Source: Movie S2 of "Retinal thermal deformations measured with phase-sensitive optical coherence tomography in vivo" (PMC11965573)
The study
The authors heat the retina of living, anaesthetised rats with a short laser pulse and use OCT phase to measure optical path length (OPL) changes, aiming to estimate temperature rise. They compare wild-type with degenerate (RCS) retinas.

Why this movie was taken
It is the wild-type example (pigmented Long Evans rat, retina bleached beforehand with green light to prevent light-evoked responses). A 532-nm beam aligned to the centre of the imaged line is on for 10 ms, apparently from t = 0. Cross-sections were taken at 10 kHz; the printed clock runs from -5.0 to 40.0 ms. Top panel: structural image (grey, dB), inner retina up. Middle: OPL change, blue negative, red positive, ±350 nm, relative to the first frame and to the lateral image edges. OPL reflects tissue displacement and refractive index. Bottom: overlay. Low-signal regions give noisy phase. Green scale bars: axial 70 µm (a paper figure of wild-type retina gives 90 µm), lateral 50 µm.

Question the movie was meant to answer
Does OPL change around the laser pulse, and if so where in the retina and with what time course?

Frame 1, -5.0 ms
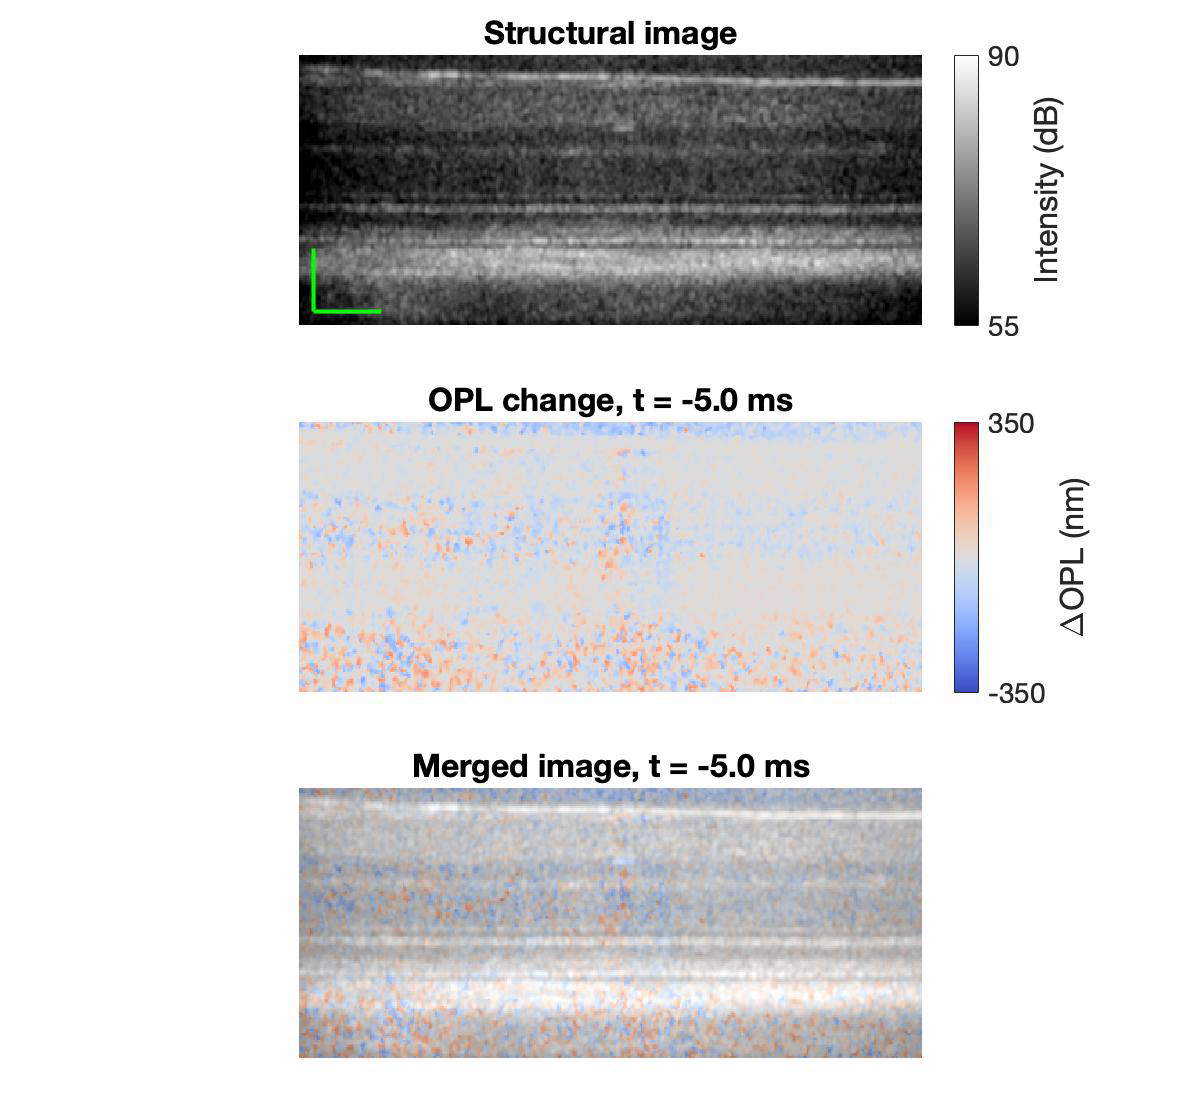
This is a living rat retina in cross-section, inner surface up. Below the bright nerve-fibre/inner limiting boundary lie the inner plexiform synapses, the darker inner nuclear layer, the thin outer plexiform band and the dark layer of photoreceptor nuclei. Deeper still, bright lines probably mark the external limiting membrane and the inner/outer segment junction, above the outer-segment tips, the retinal pigment epithelium (RPE) and the choroid.

Normally photoreceptors convert light into neural signals, while the RPE supports them and its melanin absorbs stray light. Here bleaching has used up most visual pigment, so the 532-nm pulse should act mainly as heat, absorbed largely by melanin in the RPE and choroid. Warming would expand tissue and, as in water, lower its refractive index. These can affect optical path in opposite directions, so the sign of the change is not a direct temperature reading.

Five milliseconds before the pulse, the tissue is at baseline: path change is near zero in the well-reflecting plexiform and photoreceptor–RPE bands. The speckle in the weakly scattering nuclear layers is mostly phase noise. In the choroid it begins where scattering is still bright, so flowing blood probably scrambles the phase there. A central noisy column runs below a bright spot at the inner plexiform/inner nuclear border, where rats have an intermediate capillary plexus (PMC6034000); moving red cells may disturb the phase beneath it. It already reaches the photoreceptor bands and predates the laser, so it cannot be heating.

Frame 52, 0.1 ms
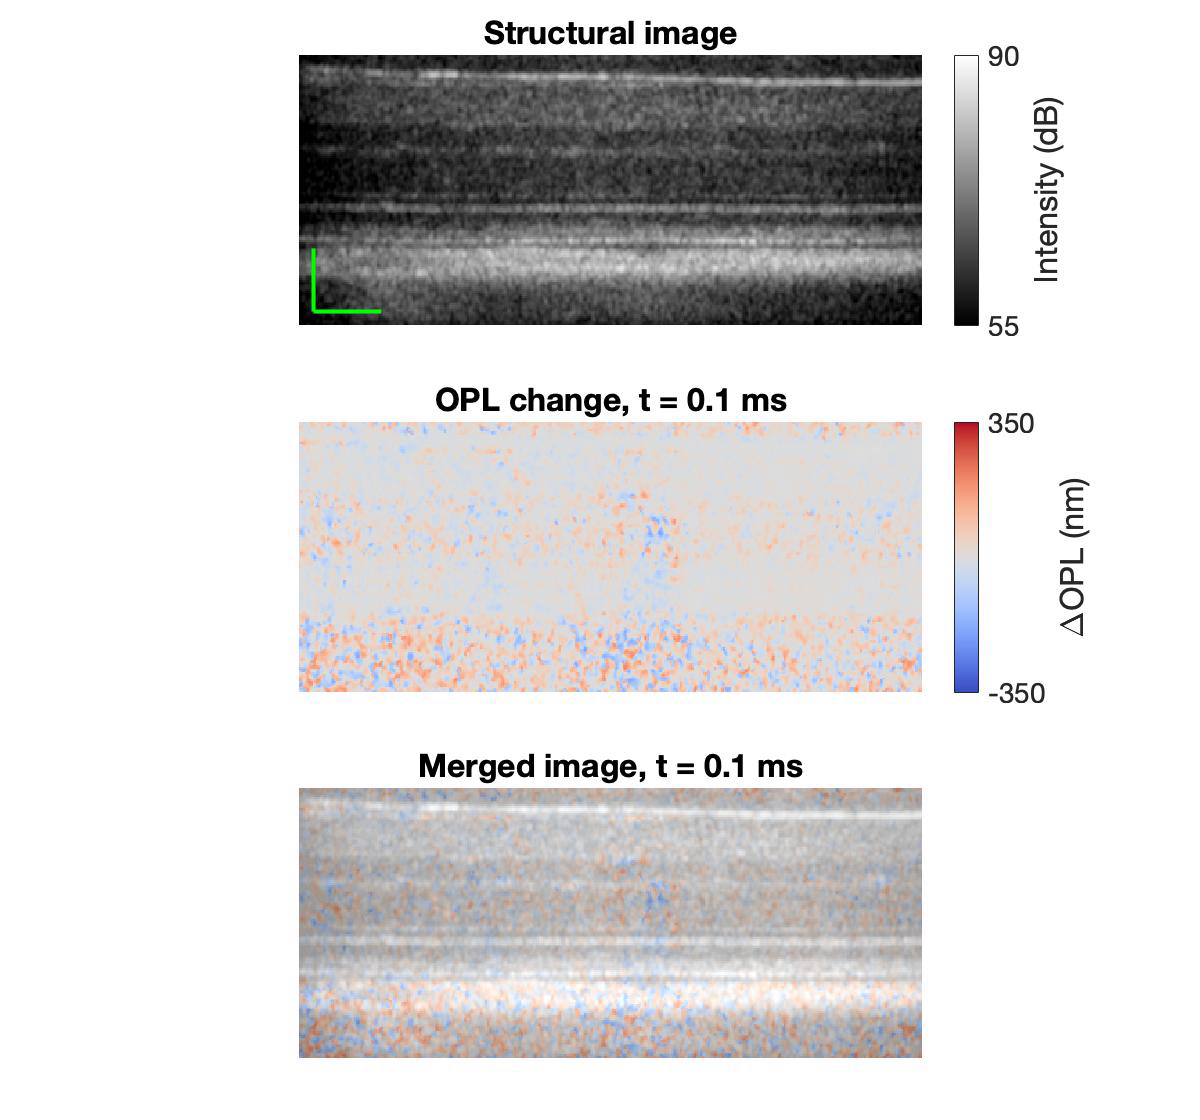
The retina has held its baseline up to the start of the pulse, and no heat response is visible yet. In the inner plexiform layer and the photoreceptor–RPE bands, path change stays near zero, so neither pulse-driven tissue motion nor spontaneous activity shows over these 5 ms. At 0.1 ms only about 1% of the pulse energy would have been delivered. From the thermal diffusivity of water, heat could have spread only some 7 µm from the absorbing melanin, so any warming is probably still confined to the RPE and choroid and too small to see. The faint sign changes in the nuclear layers reverse and fade across the whole width, so they are not a cellular response.

The bright spot at the inner plexiform/inner nuclear border has faded, and the disturbance beneath it is weaker though still present. This fits red cells passing through a capillary, since at typical capillary speeds (about 1 mm/s) a cell moves roughly its own length in 5 ms, but the vessel itself is not resolved.

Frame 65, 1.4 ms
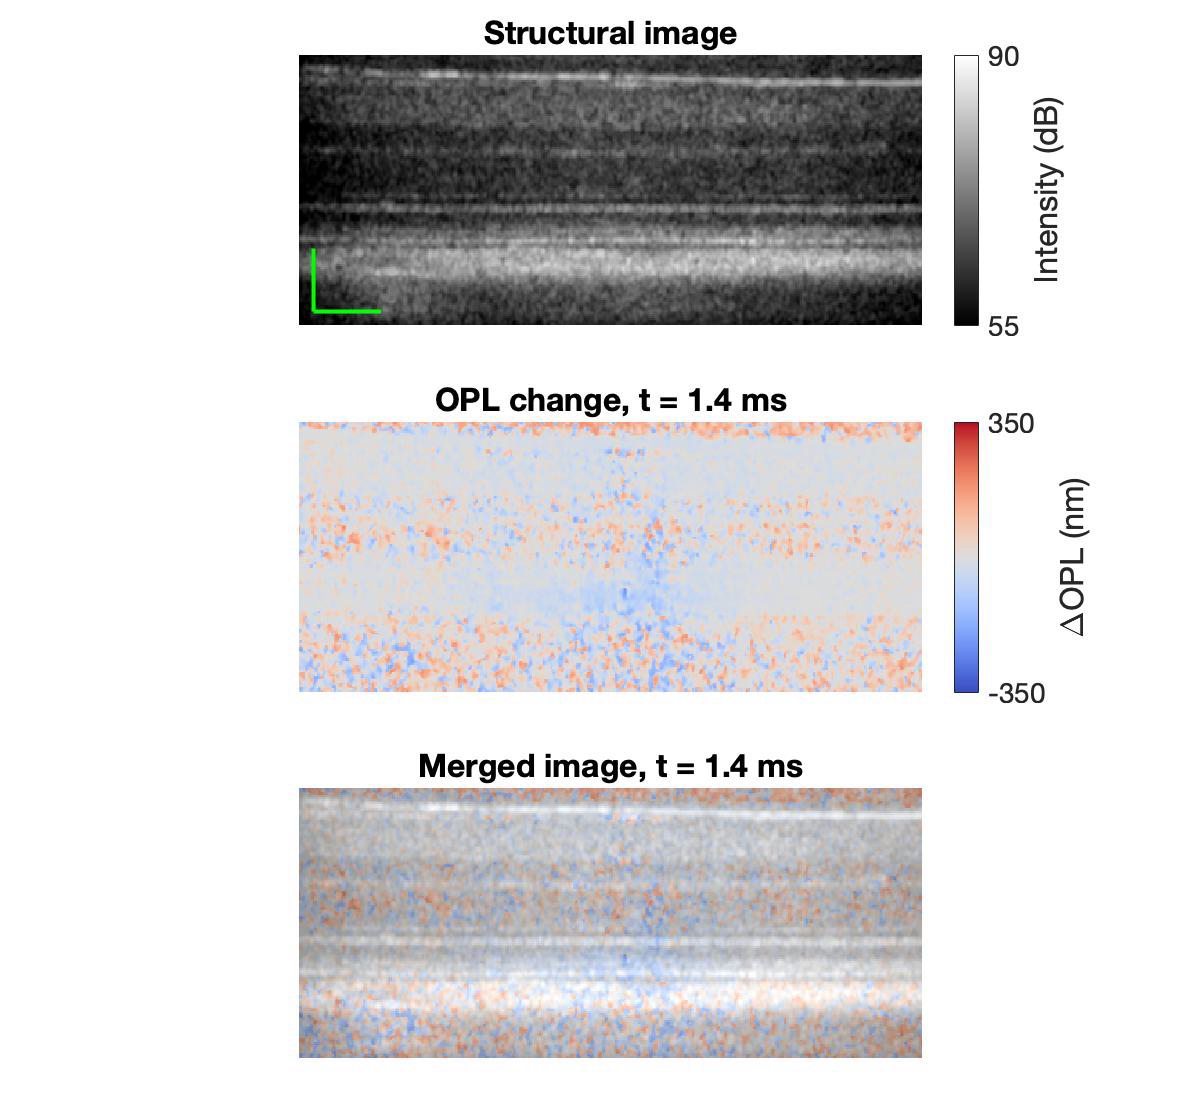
The outer retina has begun to respond to the laser. A negative OPL change has appeared under the beam, in the band from the photoreceptor outer segments to the RPE. It rises out of the noise about 0.4 ms after laser-on and by 1.4 ms reaches about 70 nm, with roughly 100 nm at its strongest point, while the flanks stay near zero.

This is where heating should start: RPE and choroidal melanin absorb the light, and by 1.4 ms heat could diffuse some 25–30 µm, about an outer-segment length. The shortening probably combines expanding tissue pushing reflectors toward the inner retina with a falling refractive index, so the two can also add. The early contraction of light-activated outer segments is an alternative, but bleaching makes it less likely.

The rest of the retina above the beam moves too. Between about 0.8 and 1.4 ms the nerve-fibre boundary, inner plexiform layer, external limiting membrane and inner/outer segment junction all shift by about 20 nm. Heat cannot yet have reached the inner layers, over 100 µm from the RPE, and equal shifts mean they move together. The heated outer tissue is probably lifting the neural retina slightly toward the vitreous.

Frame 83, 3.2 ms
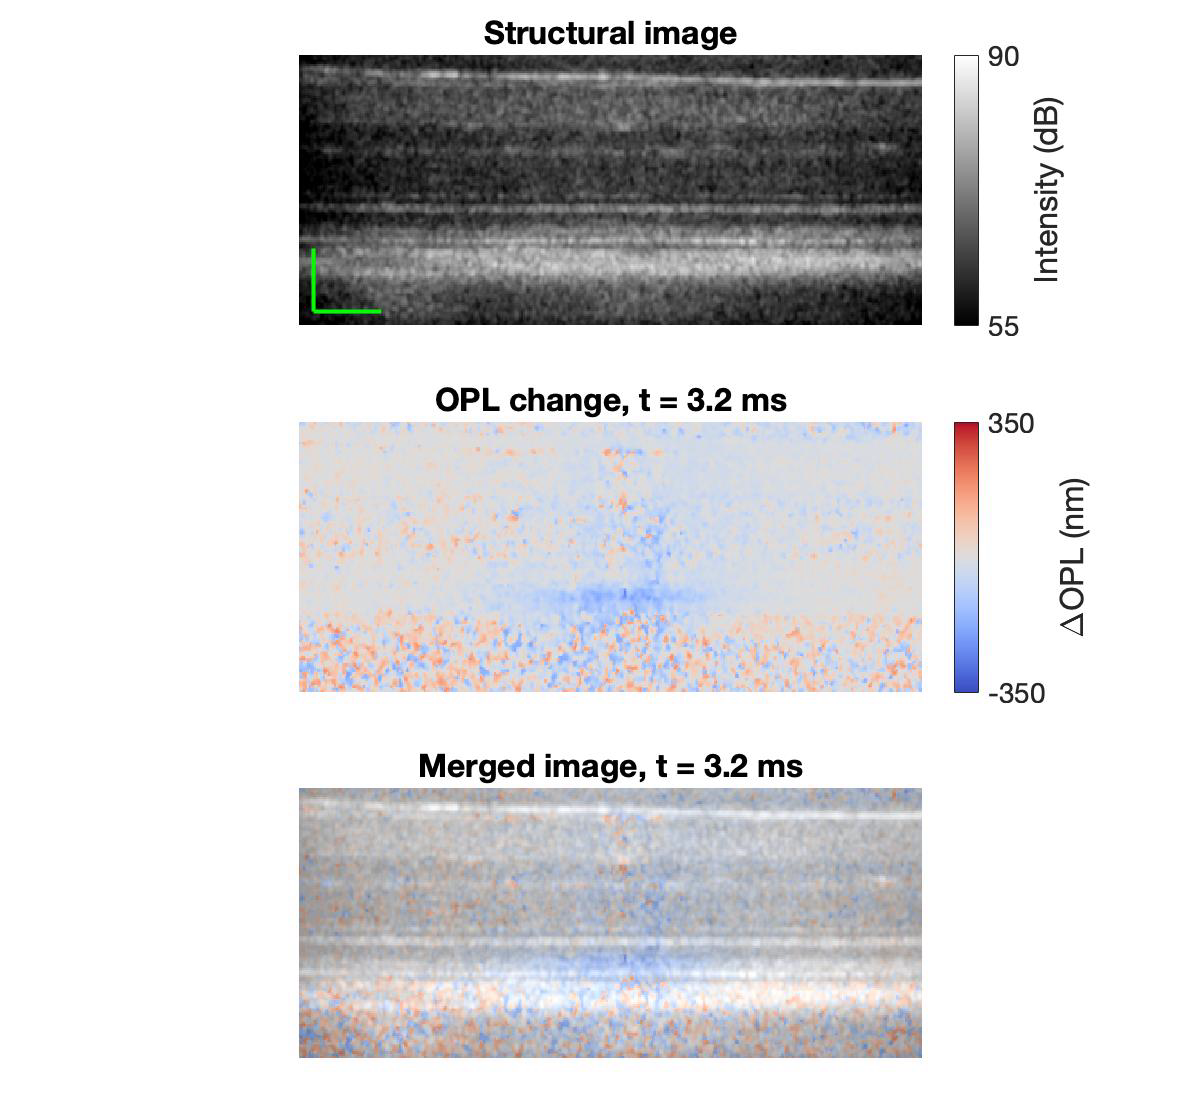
The outer retina keeps responding while the pulse is still on. The negative path change has grown steadily to roughly 140 nm, sharpening into a band at the outer-segment tips and their contact with the RPE, about 115 µm wide at half its depth. Continued growth fits melanin absorbing light faster than heat can leave; heat could by now have diffused about 40 µm.

The neural retina above behaves differently. From the nerve-fibre boundary to the inner/outer segment junction, the layers under the beam have held a common shift of about 20–30 nm since roughly 2 ms. Such a shared shift fits the retina being lifted as one sheet. Rigid lifting alone would move the outer-segment tips equally, yet they shift about five times more than the junction, so the optical path across the outer segments is itself shortening by more than 100 nm. Expanding RPE may compress them, their refractive index may be falling, or both.

The bright spot at the inner plexiform border has returned, fitting another passing red cell.

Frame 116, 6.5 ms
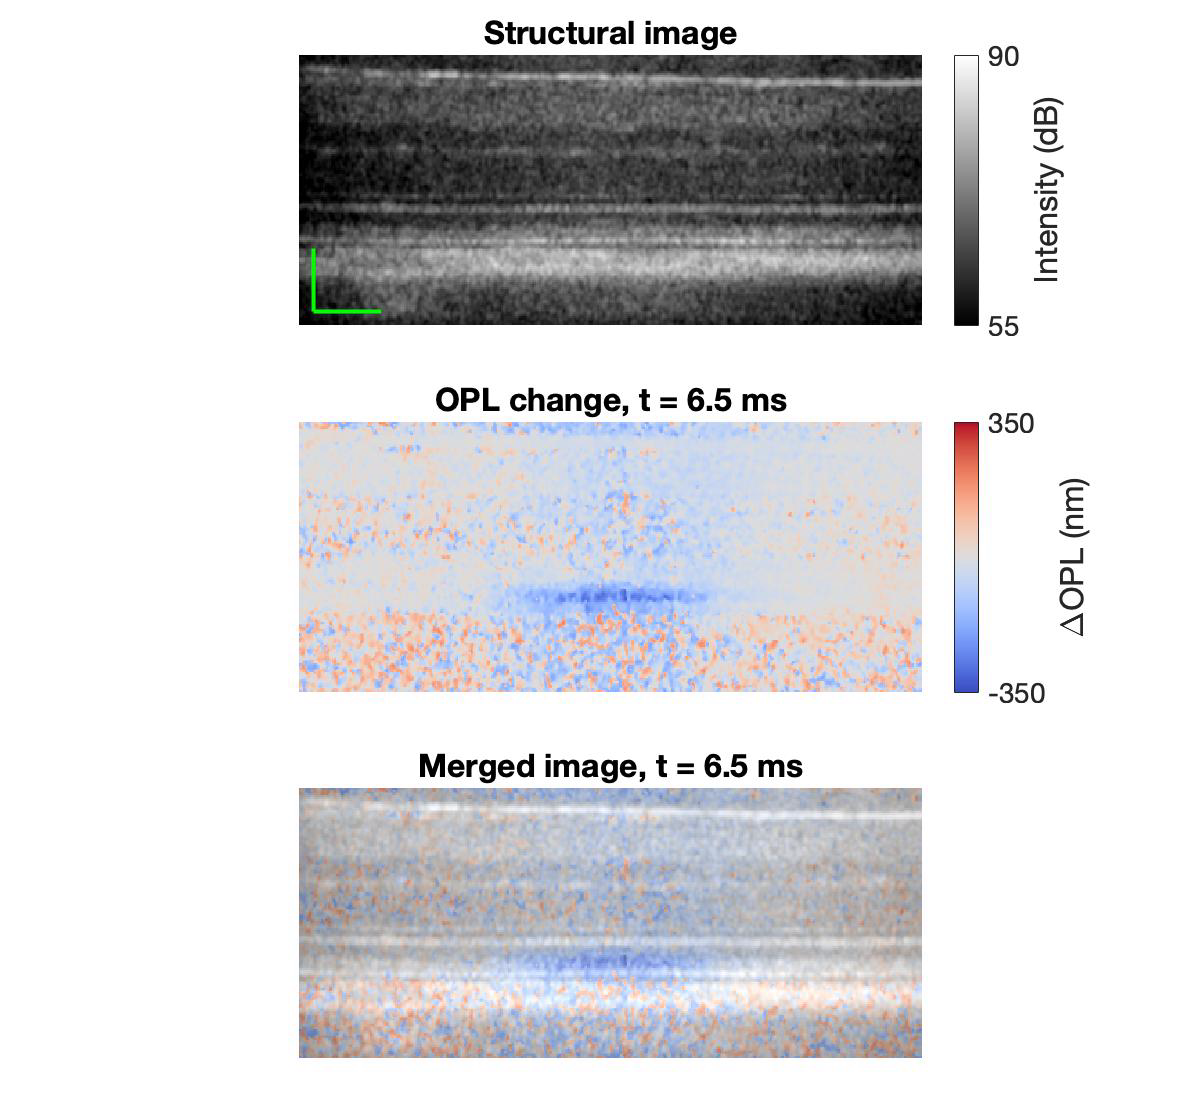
The outer retina is still being driven by the pulse: the negative path change at the outer-segment tips and their RPE contact has deepened to roughly 235 nm. It has widened little (about 130 µm at half depth), so absorption under the beam still seems to outpace sideways heat loss. The probable inner/outer segment junction shifts far less, about 40 nm, so the path across the outer segments keeps shortening. Just below the peak, the line that probably marks the RPE and its basement membrane changes by only about 140 nm. Swelling RPE pushing the tips inward from a steadier base would do this, though phase noise begins close by.

The shared shift of the layers above has deepened only slightly, to about 30–45 nm, and is about as large in the inner plexiform layer as at the inner/outer segment junction. Heat could have diffused only about 60 µm, and the inner plexiform layer lies over 100 µm from the RPE. Its phase depends only on its own position and the tissue above it, so the whole neural retina is probably still being held slightly toward the vitreous.

The bright spot at the inner plexiform border has faded again, weakening the disturbance beneath it.

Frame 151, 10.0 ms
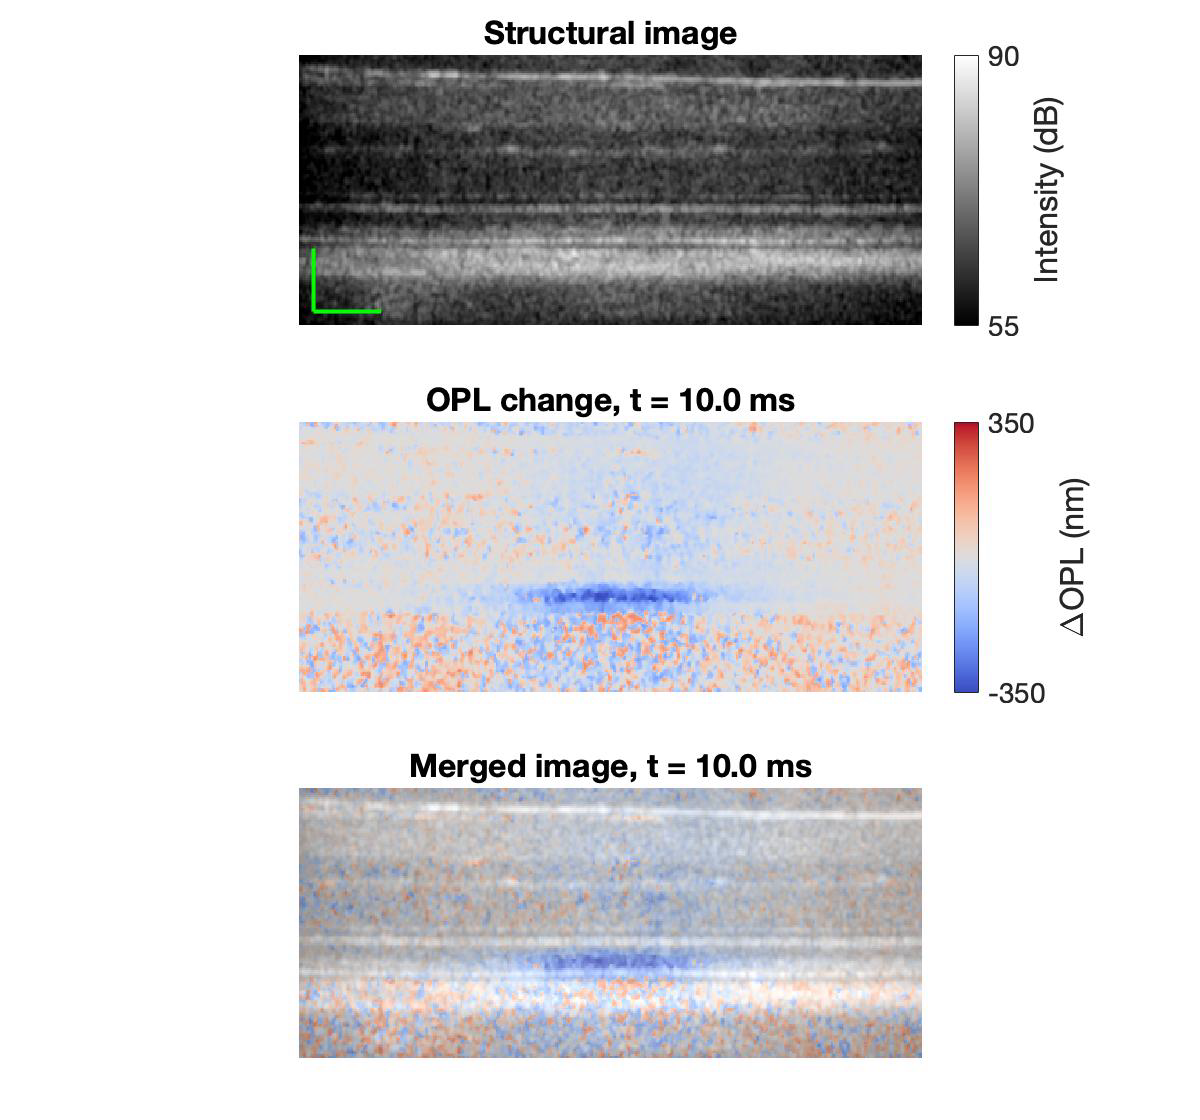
By the end of the 10-ms pulse, the outer retina has reached its strongest response. The negative path change at the outer-segment tips and their RPE contact has deepened to roughly 290–300 nm, so melanin has been absorbing faster than heat can escape. The strong core is about 120 µm wide at half depth, with faint flanks reaching some 260 µm across that may reflect heat spreading sideways. Shortening across the outer segments still dominates, and the RPE line beneath has moved less than the tips, by about 170–180 nm. The retinal layers keep their normal reflectivity, so there is no visible sign of coagulation.

The layers above have not followed this growth. From the inner plexiform layer to the inner/outer segment junction, their shared shift has stayed at about 30–45 nm since 6.5 ms, and it is just beginning to ease as the pulse ends. A plateau beneath a still-growing outer response suggests that the retina is lifted early and then held, while most further change is taken up within the outer segments.

The mixed positive and negative signal in central choroid could include phase wrapping, so it cannot be read as tissue movement.

